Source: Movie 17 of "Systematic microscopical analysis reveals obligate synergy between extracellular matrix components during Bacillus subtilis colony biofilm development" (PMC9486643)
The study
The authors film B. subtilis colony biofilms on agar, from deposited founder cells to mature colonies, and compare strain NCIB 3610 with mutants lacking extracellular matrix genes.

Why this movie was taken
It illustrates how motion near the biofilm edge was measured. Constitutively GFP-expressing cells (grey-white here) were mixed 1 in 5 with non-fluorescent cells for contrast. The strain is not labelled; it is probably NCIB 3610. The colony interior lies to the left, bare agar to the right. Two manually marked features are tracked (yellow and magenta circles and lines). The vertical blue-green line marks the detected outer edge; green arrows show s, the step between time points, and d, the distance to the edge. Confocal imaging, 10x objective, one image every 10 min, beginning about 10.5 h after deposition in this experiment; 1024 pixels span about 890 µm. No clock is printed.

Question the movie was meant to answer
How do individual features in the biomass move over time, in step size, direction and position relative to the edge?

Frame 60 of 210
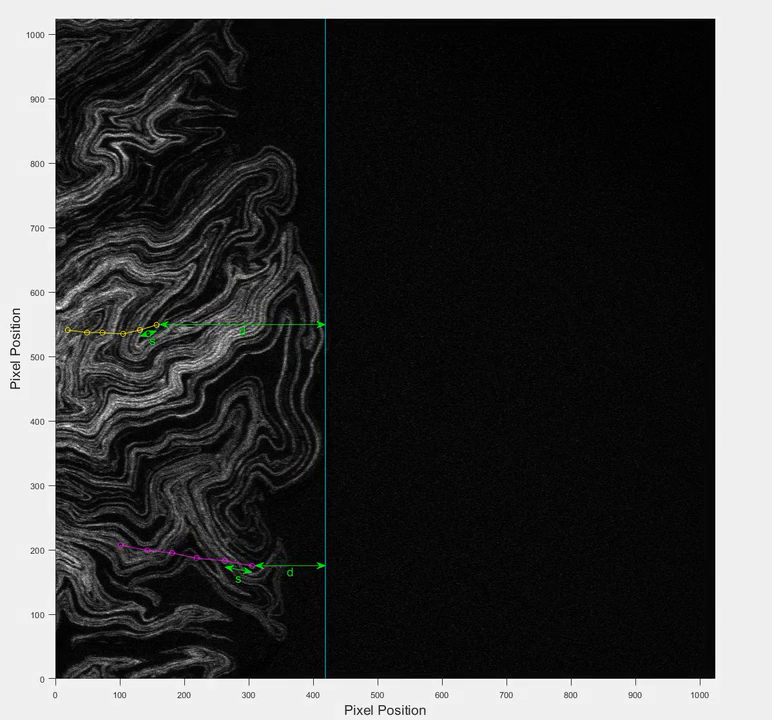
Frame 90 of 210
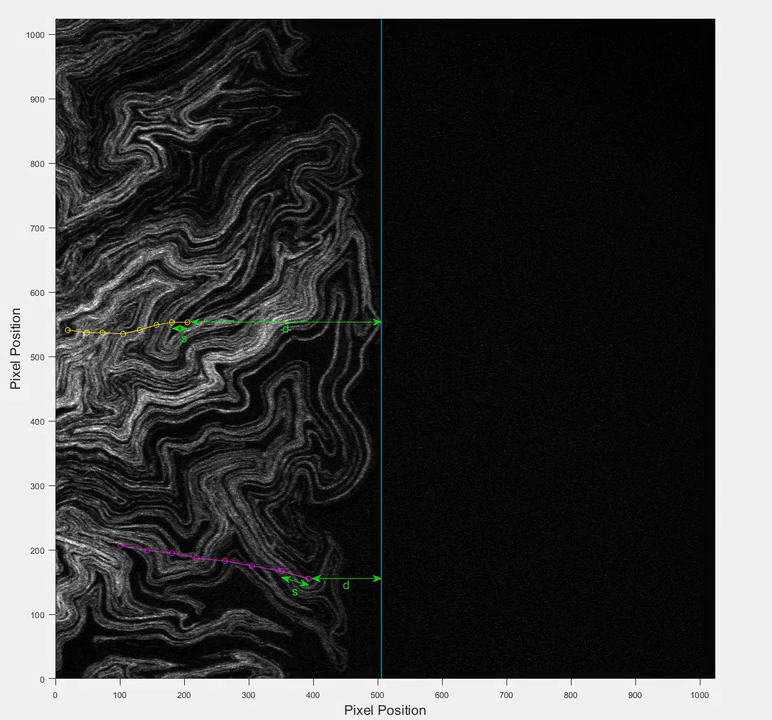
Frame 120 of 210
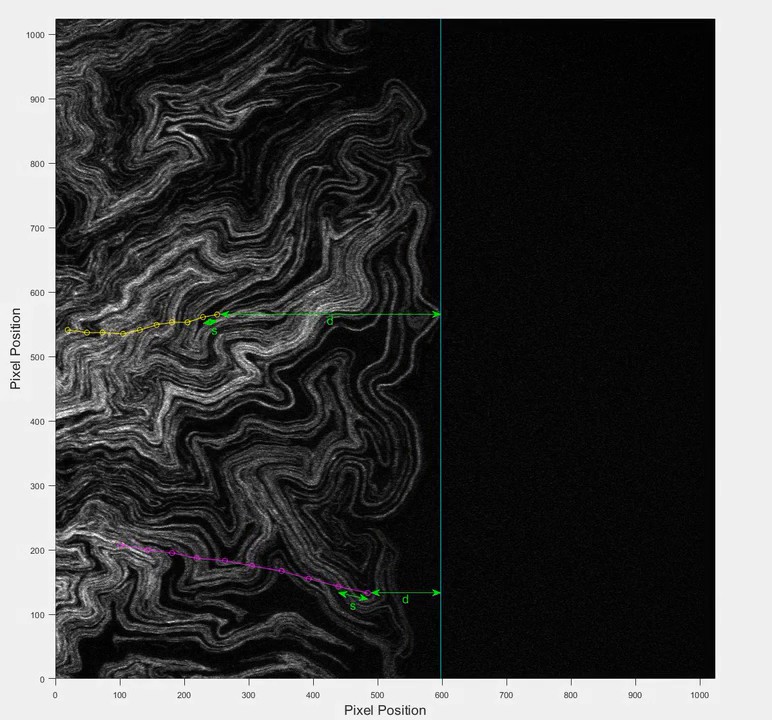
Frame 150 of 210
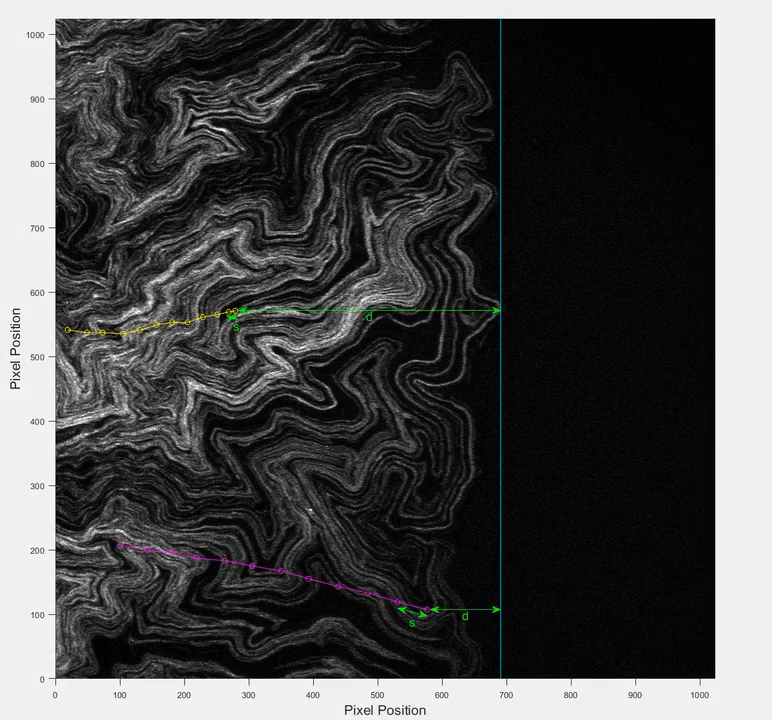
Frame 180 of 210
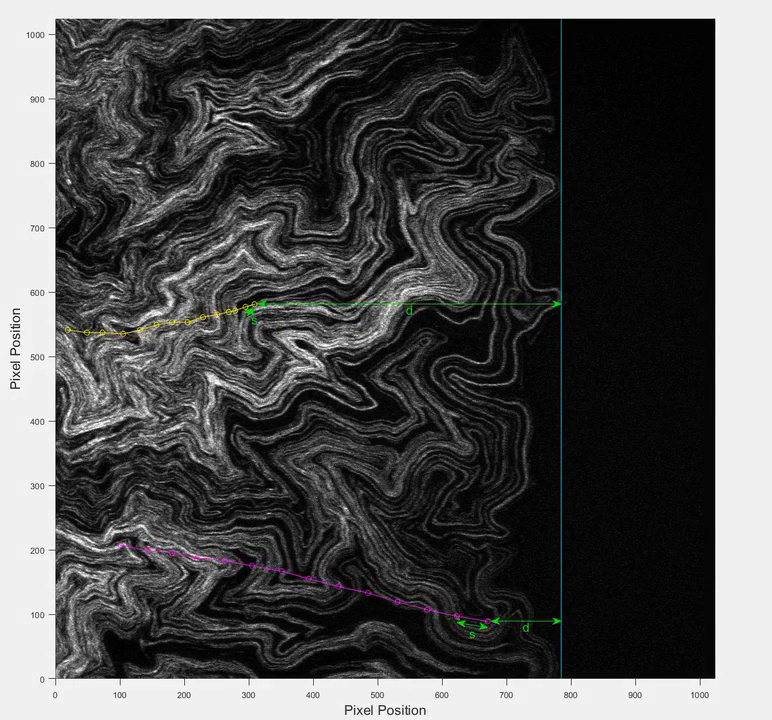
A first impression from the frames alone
The biomass ahead of the front feature stretches outward about twice as fast as the rest of the sheet. Measured against its own lobe, the front feature does not keep a constant distance from the front. Combining note values, the lip lay about 41-46 µm ahead of the feature at frames 30-60, about 73 µm at frame 150, about 95 µm at frame 180 and 114 µm at frame 210. This is about 10% or more outward extension per step late on, against 4-6% across the belt. The steady d of about 98 µm hides it because the edge line follows another lobe. Possible causes, all inferred: rim-parallel chains turning outward through the new hook, neighbouring lobes squeezing this one, locally faster elongation, or chains fed into the lip from the side. Extension this far above the average suggests that chain reorientation or lateral feeding adds to growth.

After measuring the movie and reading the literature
Biofilm edge lobe advances by swinging and stretching
In one lobe of a Bacillus subtilis biofilm edge, the tip pulls ahead of a tracked mark, about three fifths because the line from mark to tip swings to point outward and two fifths because the two really move apart, at a rate typical of neighbouring lobes.

The first reader saw that, in one lobe of the biofilm edge, the lip draws away from the tracked magenta mark about twice as fast as the sheet extends, and suspected turning chains, sideways feeding, squeezing or extra growth.

The file contains 15 images 10 min apart. I tracked material between them, checked forward and back and with synthetic warps.

The lip at frame 210 is the same strand as at frame 60, so the reader's main refutation fails. From the hand mark, the outward gap to lip material grows 43 to 99 µm, 7-8% per step rather than 10%, against 4-6% elsewhere. But from a material point just below the mark it grows about 6%, like the belt, so the size of the excess depends on the anchor.

At frame 60 the lip lies well to the side of the mark; by frame 210 it is nearly straight ahead. The distance between them grows only 3.3% per step while the direction swings from 55° to 16°. Swing supplies about 60% of the extension from the mark, whichever of five lip points is used, but only about 37% from the material point below it. The outer strand lengthens 9.3% per step, within the range of other front lobes (8.6%), and area growth is not raised. The part of the strand that lengthens fastest does so at about the rate of ordinary division. Extra growth and side feeding are therefore not needed, though unlabelled chains cannot be excluded.

The lobe's swing is unusual: 11 of 210 matched pairs in other lobes of this movie swing as much (rows overlap, so they are not independent). Its gain is less so: 30 of 210 gain as much, mostly with more stretch (8.0%) and less swing (17°). In the tapA mutant, 55 of 141 rows widen as fast, by stretch rather than swing, though those pairs started pointing outward. So swing describes this one lobe, not the edge in general. What turns the strand was not tested, and no wild-type expansion movie was tested.

The paper measures landmark steps and distance to a single edge line; I found no local rim distance or strand rotation in it, but Fig. S4 and S5 could not be opened. Growing, turning loops at the colony edge and growth-driven buckling are already described in B. subtilis. What remains is a set of strand-level numbers for one lobe, and a caution that steady distance to a straight edge line can hide local turning.

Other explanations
1. Locally faster elongation explains the lip (about 8%). For: the upper strand part lengthens 10.9-13.5% per step depending on the split, above most other arcs. Against: that is about the 12.8% expected of a 54-min division time, and the lip part lengthens 3.4-5.8%.

2. Chains fed in from the side (about 5%). For: unlabelled chains sliding in cannot be excluded. Against: points stay in order along one strand; area growth is not raised.

3. Squeezing by neighbouring lobes as a contributor to the swing (about 15%; compatible with the main reading). For: rotation there is 0.11 rad per step against 0.04 elsewhere. Against: nothing measured force or gap closure.

4. The excess is partly a choice of anchor (about 35% as a contributor). For: the material anchor below the mark gives 6.2% per step, belt level. Against: that anchor is another part of the same turning lobe; material 12 px below the mark stays within 8 px of it.

5. A different strand at frame 210 (about 2%). Against: continuous tracking.

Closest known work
PMC4403855 (nearest; opened at matching passages): B. subtilis chain bundles fold into loops at the colony edge that push themselves outward; a model with elongation and turning reproduces them. Same: edge loops advance by chain growth plus turning. Differs: sliding colonies; no split of extension into swing and stretch in those passages.

PMC6533293 (opened at matching passages): growing chains buckle and show edge instabilities. Same: growth-driven buckling reshapes edge lobes. Differs: strain 168, 21 °C, critical length and radius.

PMC9486643 (source, opened): landmark steps and d, not local rim geometry.

Left as new: only the strand-level numbers for one lobe.

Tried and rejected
My first version said the lip advances chiefly by swing and not by extra stretch. The matched control and second anchor narrowed this to 59-61% from the hand mark, about 37% from a material point below it, and not a general rule. An earlier control used horizontal pairs, which cannot gain by swinging; a check replaced it for this movie only. My earlier figure of 45 of 56 µm gained from the lip half of the strand includes that half's lengthening, so it is not a rotation share.

Optical flow failed on images 0-2, redone; late lip flow had 5-19 px return errors, redone. The automatic rim finder was cut by overlays and not used. Dense gradients inside the lip are probably biased low. The tapA run failed once on a frame border. Fig. S4 and S5 images could not be opened; mmc2 was opened in search of wild type expansion but shows early growth.

